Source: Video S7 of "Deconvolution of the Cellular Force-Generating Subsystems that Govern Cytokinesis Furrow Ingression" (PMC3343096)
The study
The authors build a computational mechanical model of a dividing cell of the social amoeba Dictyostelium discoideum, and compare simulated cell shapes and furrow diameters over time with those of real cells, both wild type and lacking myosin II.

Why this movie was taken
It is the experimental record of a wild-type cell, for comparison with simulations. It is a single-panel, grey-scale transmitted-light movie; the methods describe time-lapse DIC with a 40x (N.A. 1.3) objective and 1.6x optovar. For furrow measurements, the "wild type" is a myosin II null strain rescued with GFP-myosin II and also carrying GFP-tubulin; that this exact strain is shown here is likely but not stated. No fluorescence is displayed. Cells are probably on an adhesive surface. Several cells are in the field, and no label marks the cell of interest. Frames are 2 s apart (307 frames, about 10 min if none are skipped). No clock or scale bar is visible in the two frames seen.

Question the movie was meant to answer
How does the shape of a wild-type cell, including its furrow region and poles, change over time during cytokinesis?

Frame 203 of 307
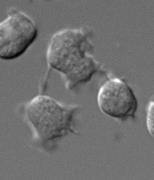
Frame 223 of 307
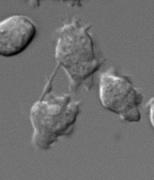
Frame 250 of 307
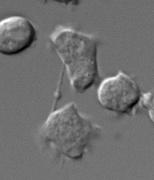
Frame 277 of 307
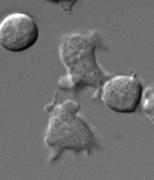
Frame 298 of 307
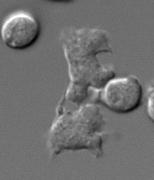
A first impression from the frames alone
The daughters stop pulling apart and turn back toward each other with the thread apparently uncut. The frames show a straight, taut-looking thread while the daughters stretch it (203-254). Both daughters then protrude inward (263-307), and the strand ends short and bowed, with no free end or recoil seen. Notes put the thread's life at about four minutes, against about 60 s from thread to cutting in adherent wild-type cells (PMC5735089). Inference: loss of outward traction may stall abscission, or the cells may be starting to fuse again. The background model covers shape and furrow diameter and does not address this ending.

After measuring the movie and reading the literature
Dividing amoeba's daughters turn back before parting
In the one dividing amoeba filmed, the two daughters stretch a fine thread for about three minutes, then push protrusions back toward each other while the thread shortens and bows, and the movie cannot show whether the thread is still a true connection at the end.

The deciding test, exchange of cytoplasm or membrane continuity between the daughters, cannot be run on a transmitted-light movie, and the pixel test of 'no free end' came out against the claim. Everything below rests on one pair.

After furrowing, this Dictyostelium pair is joined by a fine thread with a bead on it. The thread lengthens from about 22 px at frame 176 to 51 px at frame 254, roughly 4 to 10 um by the scale bar of Fig. 4D. Where tracing worked it is unbroken against noise. From about frame 254 both daughters extend protrusions into the space between them. By 307 the outline gap is 4 px and the strand is about 25 px and bowed. The bodies do not march back: the gap is 17 px at frame 280 and centroid distance is 73, 63, 70, 71 and 61 px at 254, 272, 280, 294 and 307. 'Turning back' is right for protrusions and weak for bodies.

A defocused protrusion hides the strand's upper part at 261-279. At 283-285 it is faint but above the background line as far as y = 78; then its visible end moves down, to y about 92 by 294-296, about 1 um short of the cell edge in frame 294, while the rest gains contrast. That could be a released end shortening or a segment leaving focus. From 296 it touches the upper daughter again. The lower arm is hidden once the bead reaches the lower daughter at about 272. Continuity is unproven in either direction.

A strand is visible for about 280 s, against 59 +/- 19 s from thread to cut in 55 adherent cells elsewhere. That compares one pair with another laboratory's cells, and if the strand was released near frame 290 its connected life was about 250 s. The thread was already about three minutes old while still being stretched, so loss of pull did not cause the initial delay; it might have prolonged it, which is untested.

The only other real-cell movie, a myosin II null, loses its bridge and does not reverse (0 of 1), but a neighbour crosses it. The source paper uses this movie to 330 s, about frame 166, and declines to model severing; Figs 3, S1, S2 and S3 do not show the event.

Failed abscission followed by fusion is known without adhesion (PMC5735089), re-fusion in multinucleate mutants (PMC9016623), and long bridges without dynamin A (PMC6721605). What remains is one unremarked, slow or faltering separation on a surface. Many pairs followed for 20-30 min with a membrane marker and photobleaching would decide.

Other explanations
(1) The strand was released from the upper daughter at about 288-296 and shrank toward the bead, so separation finished and the cells merely touch. For: the visible end moves down about 10 px and the remaining strand gains contrast while the background control stays flat. Against: it touches that daughter again from 296, the fade is gradual, defocus is possible, and there is no fast recoil. About 35%.
(2) True reversal, with a continuous bridge on the way to re-fusion. For: precedents PMC5735089 and PMC9016623. Against: a boundary remains at 307 and no merging is seen (0 of 1). About 7%.
(3) Contact with the third cell draws the upper daughter inward. For: contact at 263-307. Against: the lower daughter protrudes inward from about 230-254, before that contact. About 10%.
(4) Splice or display artefact: refocus and jitter exist but do not create the trend. Under 3%.

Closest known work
Nearest: PMC5735089 (passages read). Wild-type cells without substrate adhesion furrow normally, fail abscission and become binucleate by fusion after 774 +/- 353 s (55 of 55); adherent controls cut after 59 +/- 19 s, and the authors propose that traction is needed for final separation. Same: a persistent thread. Differs: here the cells crawl on a surface and no fusion is seen.
PMC9016623 (passages read): 're-fusion of already separated parts of a cell' repeatedly seen in multinucleate sepA-null cells. Differs: mutant, multinucleate.
PMC6721605 (passages read): dymA-null cells make long bridges, sometimes over 20 min. Differs: mutant.
PMC6562445 (passages read): midwife cells cross the furrow; here a neighbour touches without crossing.
PMC9895069 (word-match passage only): nothing matching.
Left as new: only that one pair on a surface stretched a thread for minutes and then protruded inward.

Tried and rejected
Automatic segmentation merged the daughters with neighbours, so hand outlines were used. The first thread-contrast kymograph used max-minus-min and cannot localise a break. The ridge tracer jumped onto the cell from frame 293, so fixed-line profiles with a background control were used. The null movie is a weak control for bridge lifetime because a neighbour covers the bridge. 'The bodies move back together' was rejected: centroid distance fluctuates.

